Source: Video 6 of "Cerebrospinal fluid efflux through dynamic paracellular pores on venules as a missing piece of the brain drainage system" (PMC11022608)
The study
The authors inject fluorescent tracers into the cerebrospinal fluid (CSF) of anaesthetised mice and image the cortex through a closed cranial window, to study how CSF and interstitial fluid solutes leave the brain, in healthy mice and in an Alzheimer's disease model.

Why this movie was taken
It is cited among the recordings from AD-model mice (APP/PS1 transgenic males, 13–18 months old). Green is FD4, a 4 kDa fluorescein-dextran infused into the cisterna magna to mark CSF. Only the green channel is visible, in a single panel. The view is probably the live CCD camera mode, used 0–100 µm below the brain surface. The text says the vessels studied are brain venules. The white dashed arrows are drawn on by the authors, change length between frames, and are not part of the sample. Scale bar 100 µm; no clock is printed and the frame interval is not stated.

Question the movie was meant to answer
How does the CSF tracer behave in and around a blood vessel of an AD-model mouse, and how does it relate to blood flow there?

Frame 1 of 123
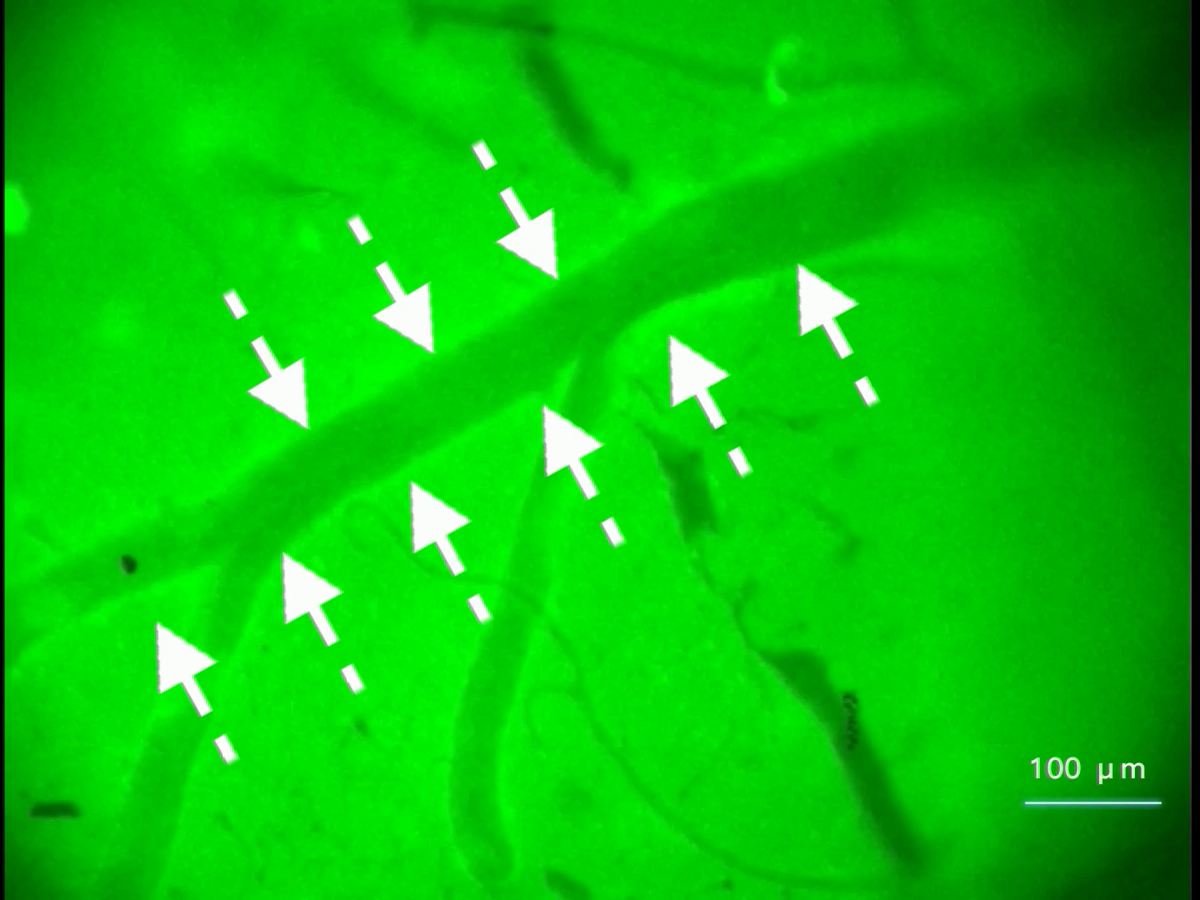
A pial or superficial cortical vessel, probably a venule as the paper states, collects blood from at least two side branches in an aged APP/PS1 mouse. Endothelium and a thin mural layer enclose its blood; outside lie the perivascular space, the pia and astrocyte endfeet, where CSF and interstitial fluid can exchange solutes. FD4, at 4 kDa, is small enough to move through these spaces, but an intact blood–brain barrier largely blocks dextran from crossing capillary endothelium. How CSF solutes leave, along vessel walls, through the meninges and lymphatics, or directly into venous blood, is debated, and in this model amyloid may alter those routes.

FD4 has already reached the tissue and CSF around the vessels, so this is a loaded state, not first arrival. The trunk widens as branches join, from about 40 µm to about 65–70 µm, as a collecting vessel should. It and its branches stay darker than their surroundings because blood holds less tracer and red cells absorb light. A slightly brighter margin beside the branch junction suggests tracer in the perivascular space. The lumen is not black, but widefield light from tracer above and below could account for that, so entry into blood is unproven. Flow cannot be judged from one frame; the next frames should show whether tracer crosses the wall or moves with blood.

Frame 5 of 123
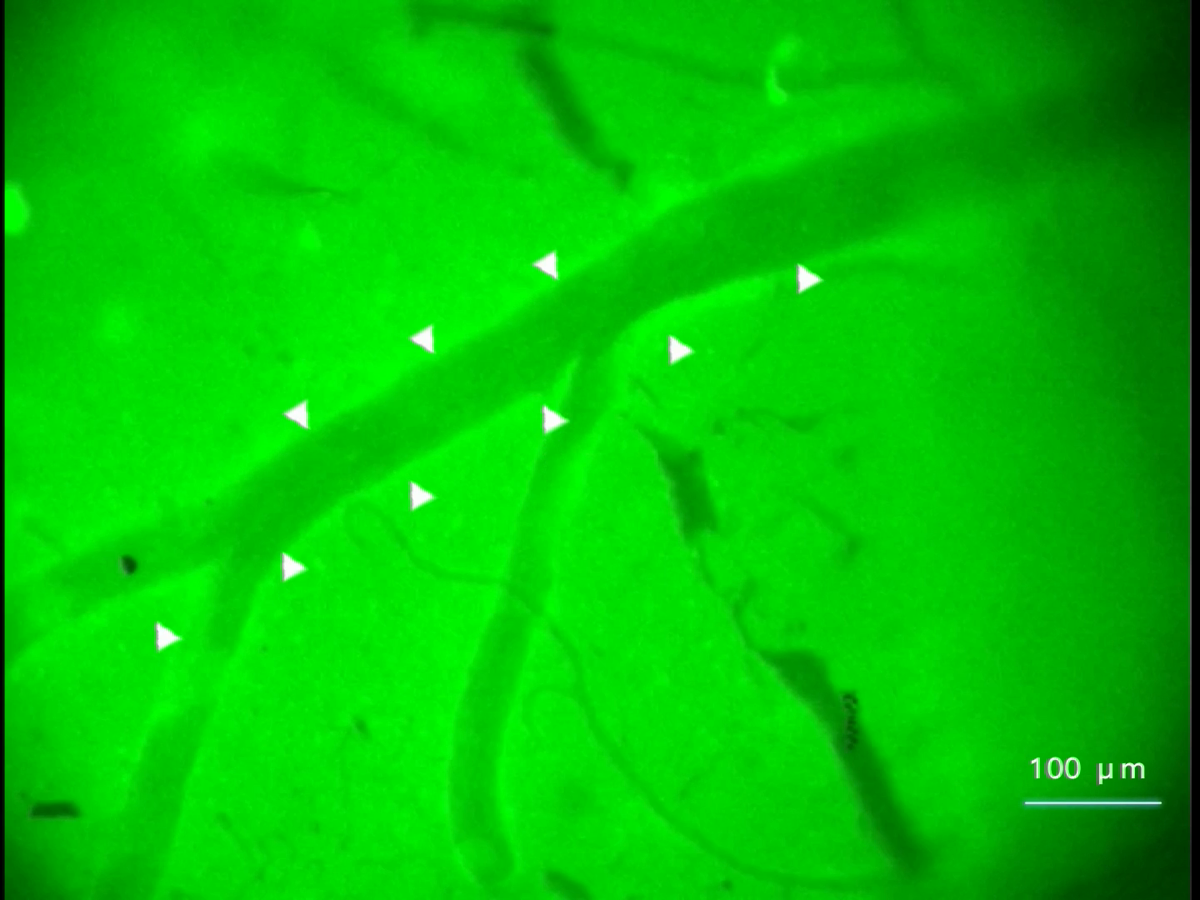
The vessel and its CSF surroundings hold steady: FD4 stays brighter in the tissue than in the blood, with no advancing front at the wall and no progressive brightening of the lumen. The trunk and side branches also keep their diameters, so no constriction or dilation is visible. Only the authors' arrows change; they point at the trunk from both sides, marking a proposed direction rather than tracer seen to move.

With the arrows smaller, the brighter margin can be followed around the branch junction and along part of the side branch. That fits FD4 held in a perivascular or pial space, though out-of-focus light at a curved vessel edge could look similar. A steady contrast does not mean transport has stopped: flowing blood could carry away small amounts of entering tracer before they build up, but an intact wall excluding FD4 would look the same. No moving streak yet reveals the blood's direction.

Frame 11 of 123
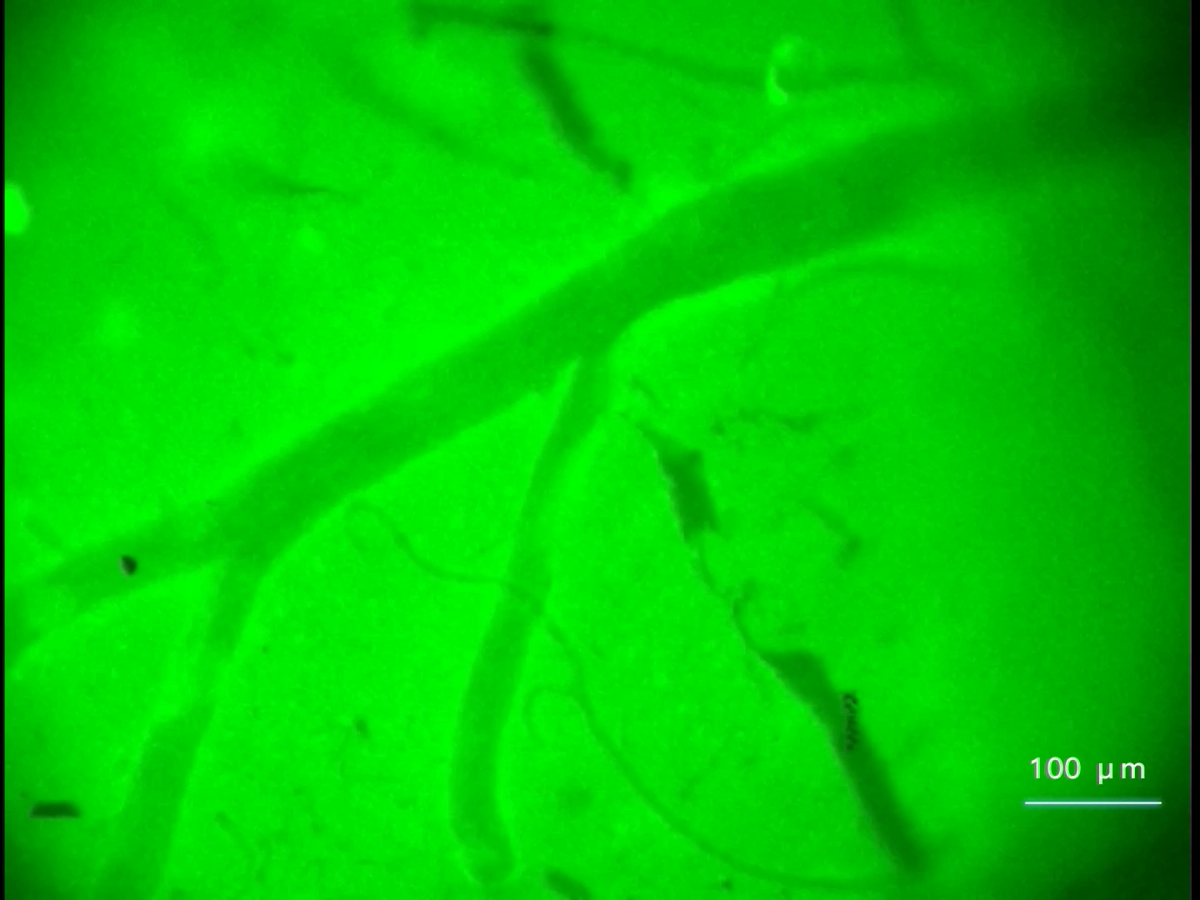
The venule keeps its blood–tissue contrast over this interval: FD4 remains brighter in the surrounding CSF and tissue than in the trunk, and no tracer front moves across the wall in either direction. The authors' arrows disappear without any change in the tracer.

Now that the arrows are gone, the wall is unobstructed. The bright margin persists beside the branch junction without widening, as expected if FD4 occupies a stable perivascular or pial space rather than spreading from a fresh leak. The side branch has a darker core and paler flank, possibly uneven red-cell columns and plasma, but the shading only flickers and no streak can be followed. Both branches join at angles leaning toward the trunk's wider end, so blood probably drains that way. Another recording of this same field in the paper agrees: there, dark patches in the trunk's blood creep toward the wider end. Here the blood column is smooth and offers no such texture, so its speed is unknown.

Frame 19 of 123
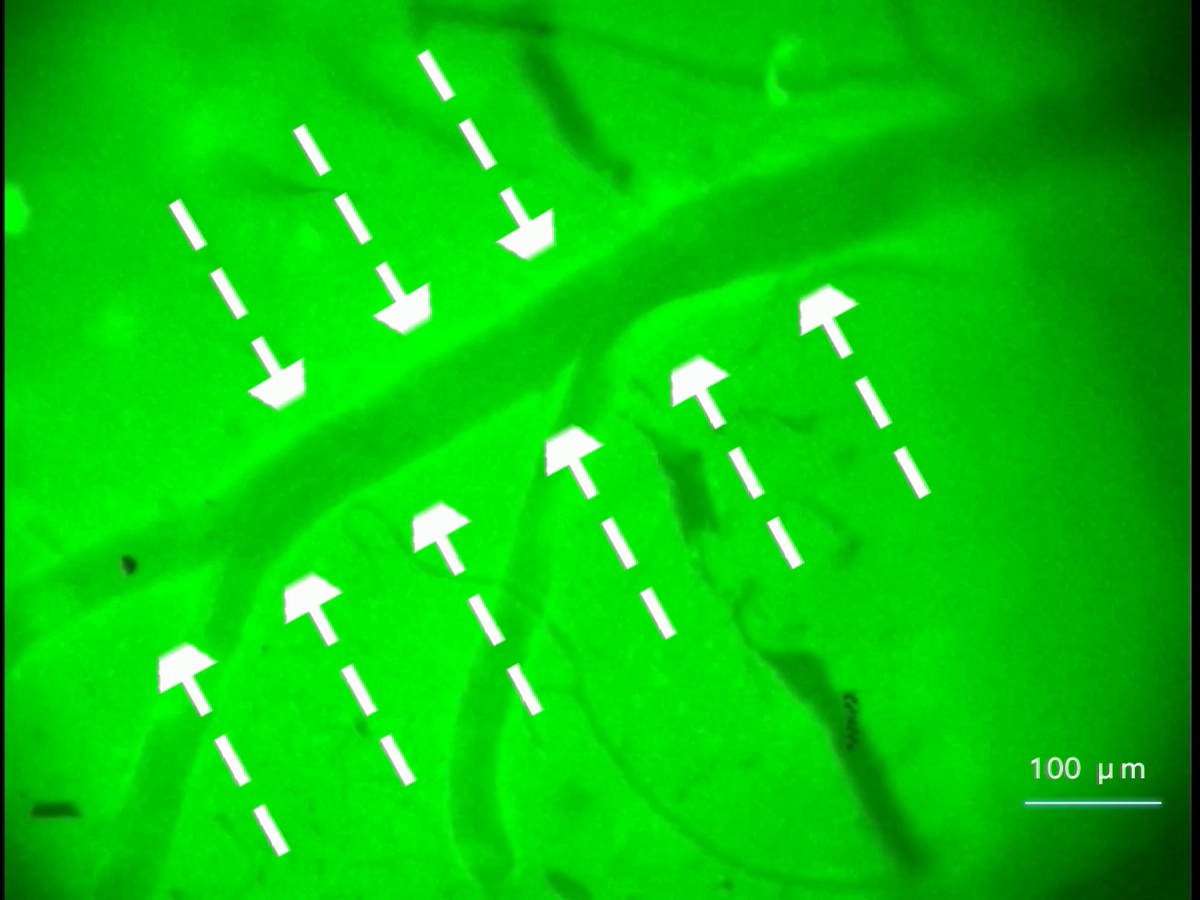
The venule and its surroundings remain in the same state: FD4 stays brighter in the CSF and tissue than in the blood, and neither the trunk nor the branches change calibre. The margin beside the junction neither brightens nor thins, and the lumen does not gain signal beyond frame-to-frame flicker.

The arrows now grow from the tissue toward the trunk on both sides, so the authors propose movement of CSF tracer toward the venule.

The frames neither show nor exclude that movement. Where FD4 fills the tissue almost evenly, solute could drift toward the wall while new tracer replaces it, with no visible front. Diffusion of a 4 kDa dextran through brain tissue would probably take minutes to cover 100 µm, possibly longer than this interval. If tracer does enter the venule, blood would dilute it and carry it off; a streak hugging the wall downstream would be better evidence, and no moving one appears here.

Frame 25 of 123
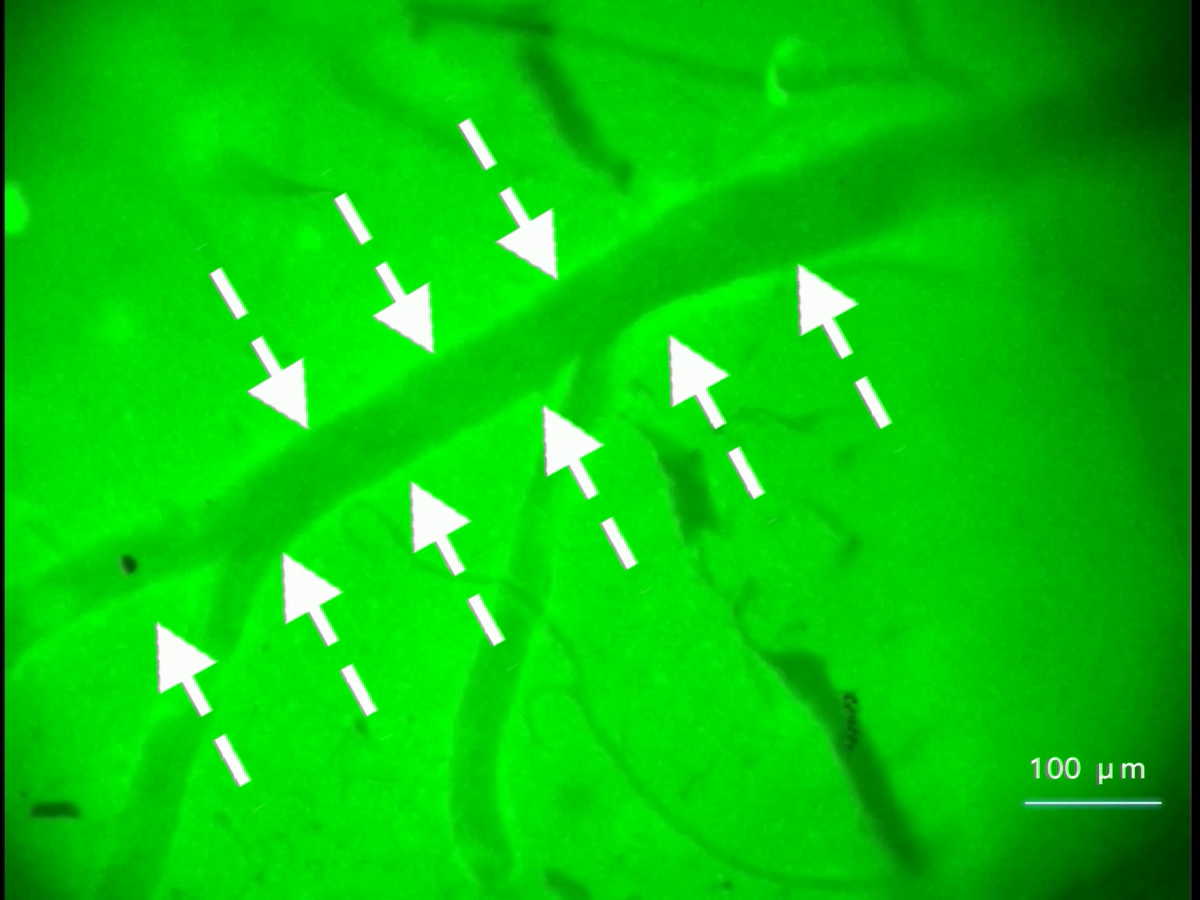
The venule and its surroundings did not visibly change: FD4 stays brighter in the CSF and tissue than in the blood, the trunk and branches keep their calibre, and the perivascular margin at the junction neither fills nor empties. The completed arrows reach the trunk wall and then shorten from their tissue ends, which confirms that the authors propose movement toward the venule, but no tracer is seen to make that journey.

A thread about 6–8 µm wide curves across the middle side branch without joining it and also stays darker than the tissue. If it is a capillary, its large wall area for its volume makes it a useful comparison: rapid, widespread FD4 entry might be expected to blur its contrast, and that does not happen. It has no clear branches, however, and could be a fibre lying above the cortex. Its steady contrast therefore says little about whether the barrier holds or blood clears whatever enters.

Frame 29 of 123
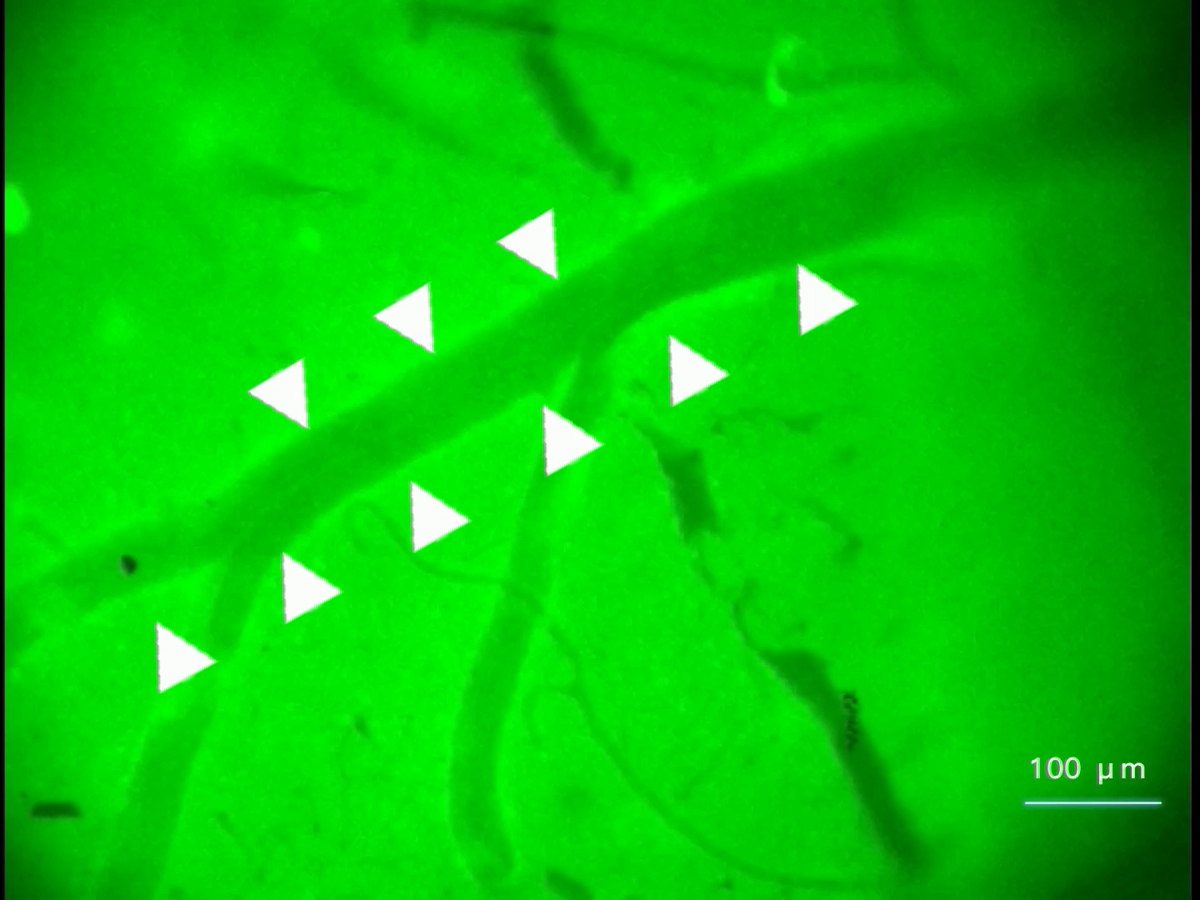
The venule and its CSF surroundings again show no visible change: FD4 stays brighter outside the vessels than in their blood, the trunk and branches hold their calibre, and no streak enters or moves along the lumen. The authors' arrows merely shrink away at the wall.

The bright margin lines both sides of the side branch where it joins the trunk, including the narrow angle between them. FD4-filled fluid probably collects in that recess of the pial or perivascular space, and its constant brightness gives no sign of local filling or drainage.

The ragged segments beyond that branch are darker than the much wider trunk. They may be vessels or pigmented or clotted material lying above more of the tracer. Either way, darkness here depends on depth and light absorption as well as FD4 content, so the trunk's intermediate brightness cannot be read as tracer concentration in its blood.

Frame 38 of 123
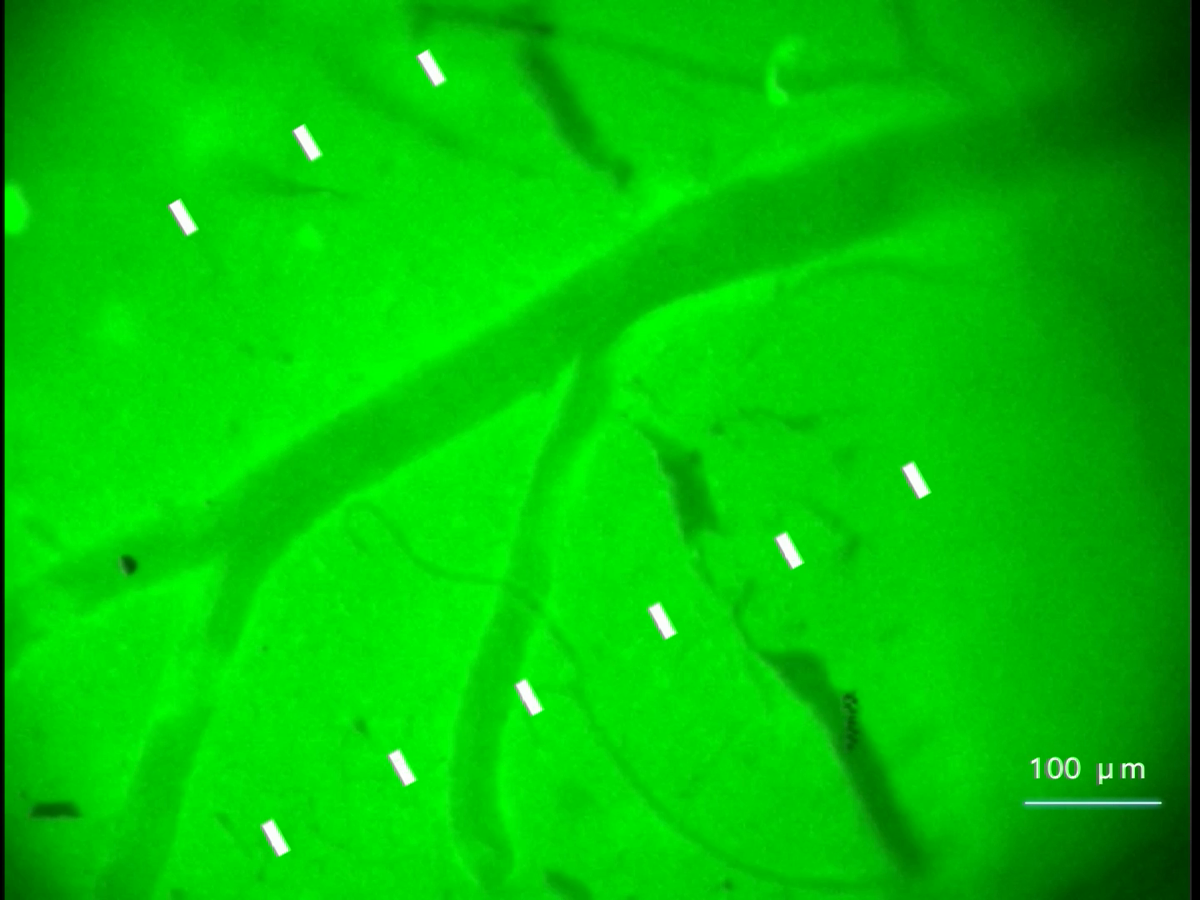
The venule and its CSF surroundings did not visibly change. FD4 stays brighter outside the vessels than in their blood, the trunk and branches keep their calibre, and the bright margin around the junction holds its width. With the wall clear of arrows for several frames, no tracer front crosses it. The authors' arrows then start again from the tissue, so their advance is a repeated animation and says nothing about the speed of CSF transport.

The side branch keeps its darker core and paler flank near the junction. I earlier suggested uneven red cells and plasma, but a sleeve of FD4-filled perivascular fluid partly overlying the vessel would look much the same. Tracer-bearing plasma from the branch should continue along the branch side of the trunk, yet that side is the darker one. The paler layer lies along the opposite wall, about 9% brighter, and fades within roughly 100 µm beyond the junction. Two streams may run side by side there before mixing, the trunk's own blood carrying fewer red cells or more tracer than the branch's, or FD4 above or beside the vessel may add light at that wall. The layer never moves, so it does not show which.

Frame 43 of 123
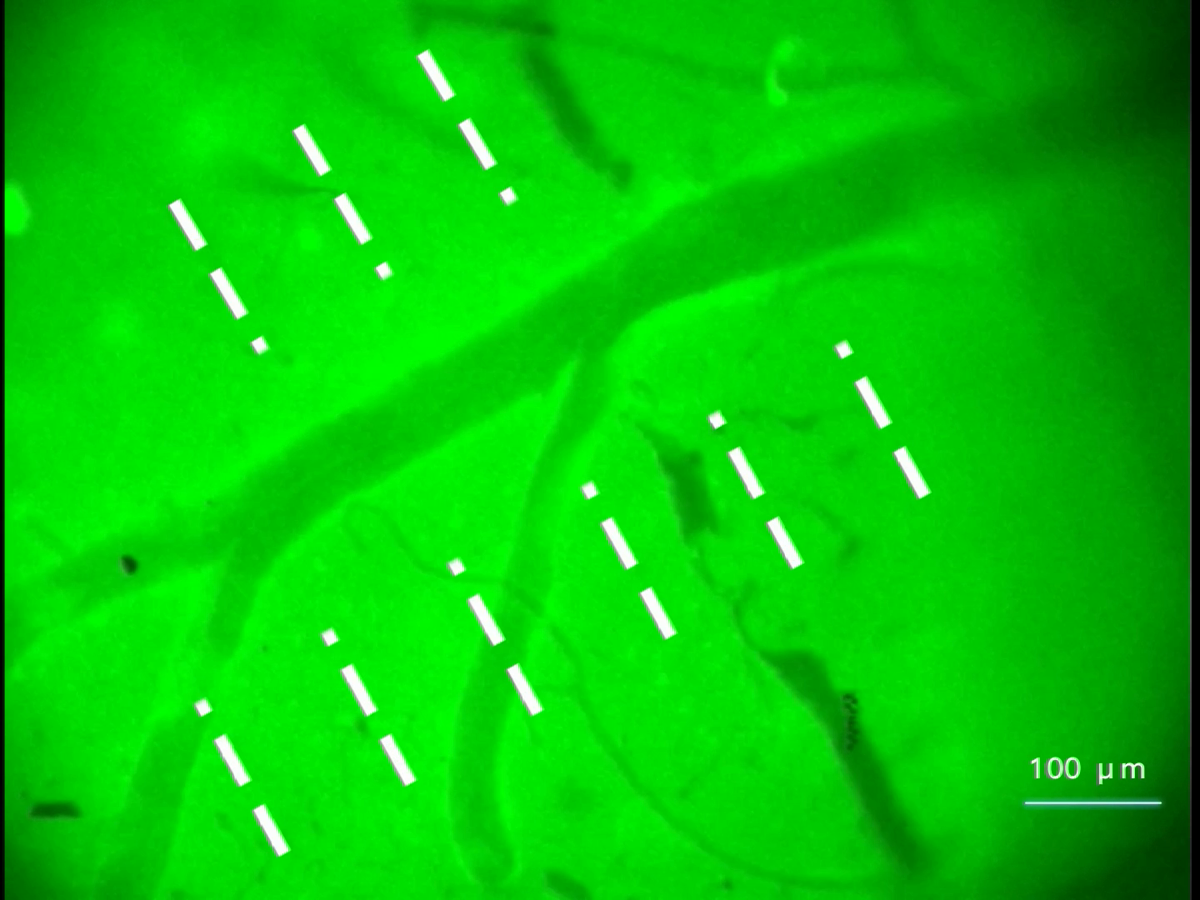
The venule and its CSF surroundings again did not visibly change: FD4 stays brighter outside the vessels than in their blood, the bright margin at the junction keeps its width, and the trunk and branches hold their calibre. Only the authors' arrows lengthen toward the trunk.

The trunk's own brightness offers a weak test of uptake. If FD4 entered all along the wall faster than incoming branch blood diluted it, plasma should carry more tracer downstream. The trunk instead darkens toward its wider end, where blood probably drains, but the tissue beside it dims as well. Relative to that tissue, the lumen stays near four-fifths of its brightness along the whole length, falling only slightly where the vessel is widest and its red-cell column thickest. These frames therefore show no downstream build-up of tracer, without ruling out entry. A largely excluding wall and slow entry masked by blood flow remain the main possibilities.

